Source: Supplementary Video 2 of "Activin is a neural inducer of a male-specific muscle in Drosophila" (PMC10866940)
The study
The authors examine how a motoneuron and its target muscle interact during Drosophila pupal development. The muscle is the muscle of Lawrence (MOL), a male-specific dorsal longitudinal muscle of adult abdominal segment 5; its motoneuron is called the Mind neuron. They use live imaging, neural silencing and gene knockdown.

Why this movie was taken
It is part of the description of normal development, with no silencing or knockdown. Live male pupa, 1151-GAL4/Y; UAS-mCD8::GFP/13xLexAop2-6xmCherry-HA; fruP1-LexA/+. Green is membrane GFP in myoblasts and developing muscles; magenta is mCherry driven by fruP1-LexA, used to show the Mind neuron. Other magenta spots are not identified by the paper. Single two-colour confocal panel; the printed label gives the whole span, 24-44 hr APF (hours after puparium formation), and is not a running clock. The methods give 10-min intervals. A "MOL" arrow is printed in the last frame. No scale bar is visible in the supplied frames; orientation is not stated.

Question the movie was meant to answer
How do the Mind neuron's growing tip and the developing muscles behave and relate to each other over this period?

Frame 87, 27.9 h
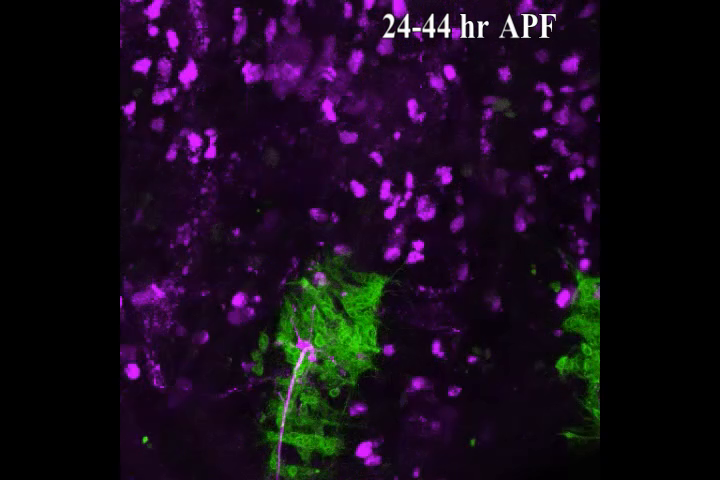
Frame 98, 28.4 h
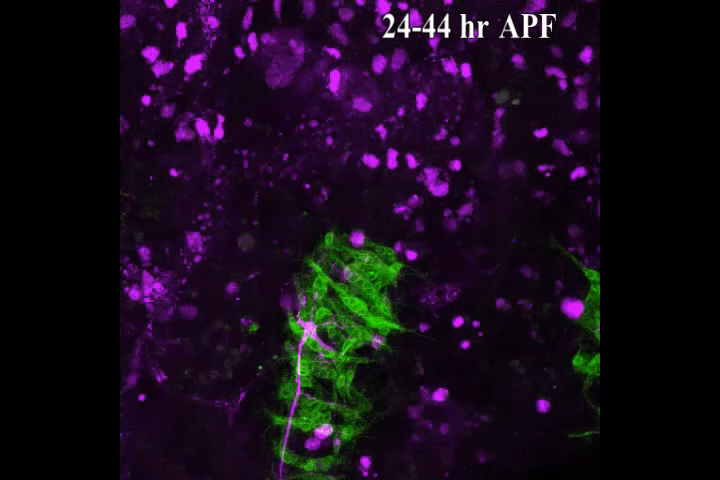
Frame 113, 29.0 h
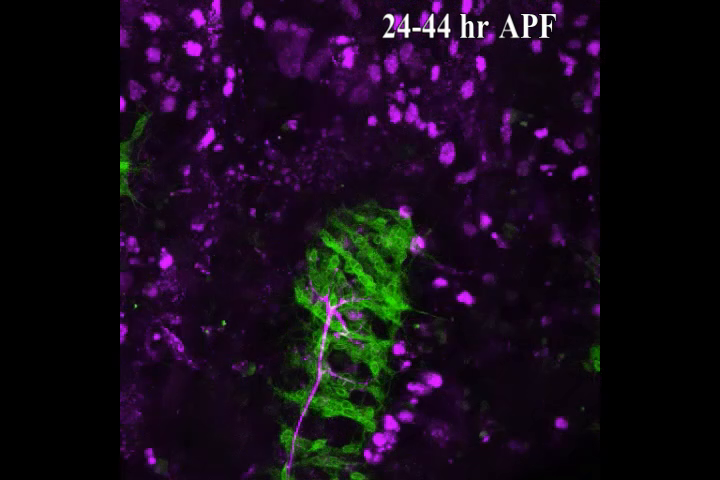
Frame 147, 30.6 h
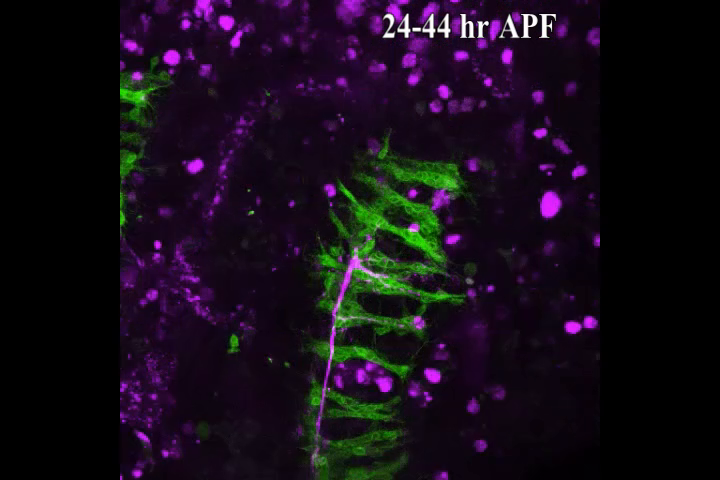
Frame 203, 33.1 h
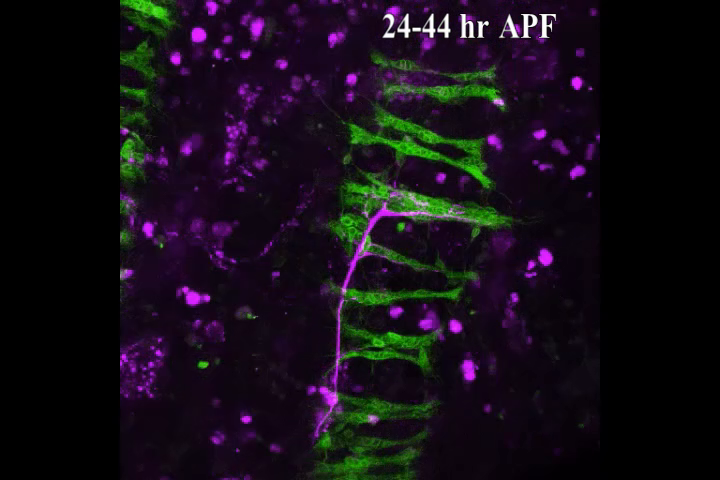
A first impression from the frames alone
The MOL forms by strands converging around nerve branches while the rest of the sheet splits. Seen: at 30.6-30.8 h several strands lie near the nerve ending. By 31.4-32.0 h they form one broad bundle threaded by mCherry branches, while gaps widen between most bundles elsewhere. Inference: the future MOL may become large because nerve-derived adhesion or a fusion signal opposes splitting locally. This is a different mechanism from extra growth of a single precursor.

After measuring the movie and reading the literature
Separate strands close up to form one muscle
In a living male fly pupa, two thin muscle strands carrying branches of one motor nerve draw together over about an hour into the male-specific muscle while their neighbours mostly stay apart, and a similar closing-up was measured in one animal whose nerve carried a silencing channel.

What could not be tested comes first. No movie lacks the Mind nerve, and none has nuclear labels or depth, so whether the nerve causes the strands to converge, and whether they fuse, is unknown.

What is seen is convergence in projection. At about 30-31 h a dim intermediate strand and a brighter lower strand flank a gap at the nerve ending, with branches along both. Their spacing fell from 29 to 13-16 pixels in about 70 min and became one peak from frame 168, while the intermediate strand left its upper neighbour. At six positions along the strands the gap was open in 6 of 6 at frame 146 and gone or shallow in 6 of 6 at frame 172. Of seven strand pairs in the wide profile this was the only one that closed and stayed closed; one other pair read as one at times and another narrowed and reopened. Close to the axon the closing was noisy.

Two parts of the first reader's account weaken. Most other gaps had opened earlier. And the merged bundle was neither wider nor greener in absolute terms; relative to its fading neighbours it may have gained, but that ratio is confounded by strands leaving the window. Merging is therefore not shown to make the muscle large.

In Movie S4, one animal with Kir2.1 in the nerve, two nerve-contacted strands closed from 47 pixels at 33.1 h to one peak at 37.1 h, at 4 of 4 positions, before degenerating; the stout conventional strand below, also contacted, stayed apart. Some double peaks reappear later. If silencing was effective by then, which is not shown, firing is not needed for this step; and contact is not enough to bring it about. Movie S3 agrees by eye; Movie S1 shows only a V-shaped partial joining.

The ordinary explanation largely suffices. The MOL is known to have several fibres, one founder each. The paper speaks of two myotubes and draws three parallel fibres with Mind branches (Fig. 1C), adjacent fibres at 32 h (Fig. 2G) and a tightening bundle (Fig. 4). Fig. 3 shows only adults, and Fig. S1 jumps from 26 to 34 h. What is left is the timing and selectivity of the closing in one normal animal, and its occurrence in one Kir2.1 animal. The 1995 and 2010 papers most likely to describe it could not be opened.

Packing of separate fibres is the best reading, at about 75%. Depth-resolved nuclear and membrane imaging with the nerve ablated would decide.

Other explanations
1. The intermediate strand fuses into the lower one as a single myotube (0.10). For: no boundary resolvable in places after frame 176. Against: later parallel branches and several striations in S3, several fibres in the adult MOL.
2. Projection overlap: strands slide over one another in depth without joining (0.08). For: single projected plane. Against: they remain together to 44 h, and similar closing occurs in S4 and S3.
3. The intermediate strand disperses, or its cells are lost or taken up by the lower strand (0.05). For: absolute green does not rise. Against: its peak moves steadily before merging.
4. Pure tissue mechanics, the nerve only following (0.02 as sole cause). Could contribute to the leading account; no nerve-free movie exists to test it.

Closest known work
Nearest opened: PMC10866940 (source): plural myotubes, aggregation and a tightening bundle in drawings; lateral convergence of separated strands, and its occurrence with Kir2.1, not stated. PMC8316392 (opened by passages): D. melanogaster MOL is several multinucleate fibres, one founder each, enlarged by recruiting more myocytes; same composition, no live assembly in the passages read. PMC7190187 (opened by passages): founder number sets dorsal abdominal muscle number; no MOL convergence in the passages read. PMC7862658 (abstract only): testis myotubes move as a cohesive cluster; different muscle. Not openable and most likely to contain the step: Currie and Bate 1995, Nojima et al. 2010. Left as new: the timing and selectivity of strand convergence (1 measured normal animal) and its occurrence in 1 Kir2.1 animal.

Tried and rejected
Size gain at merging: not supported in absolute green or width, undecided relative to neighbours. Uniqueness of narrowing: weakened, since one other pair reads as one at some frames and another narrows and reopens; only lasting closure is particular to this pair. S1 could not be measured because of display saturation. S3 is too crowded by bright single cells. Axon tracking in S2 jumps by several px at some frames (for example 202-206), so only distances within a frame are used; S4 uses cumulative registration with the same safeguard.

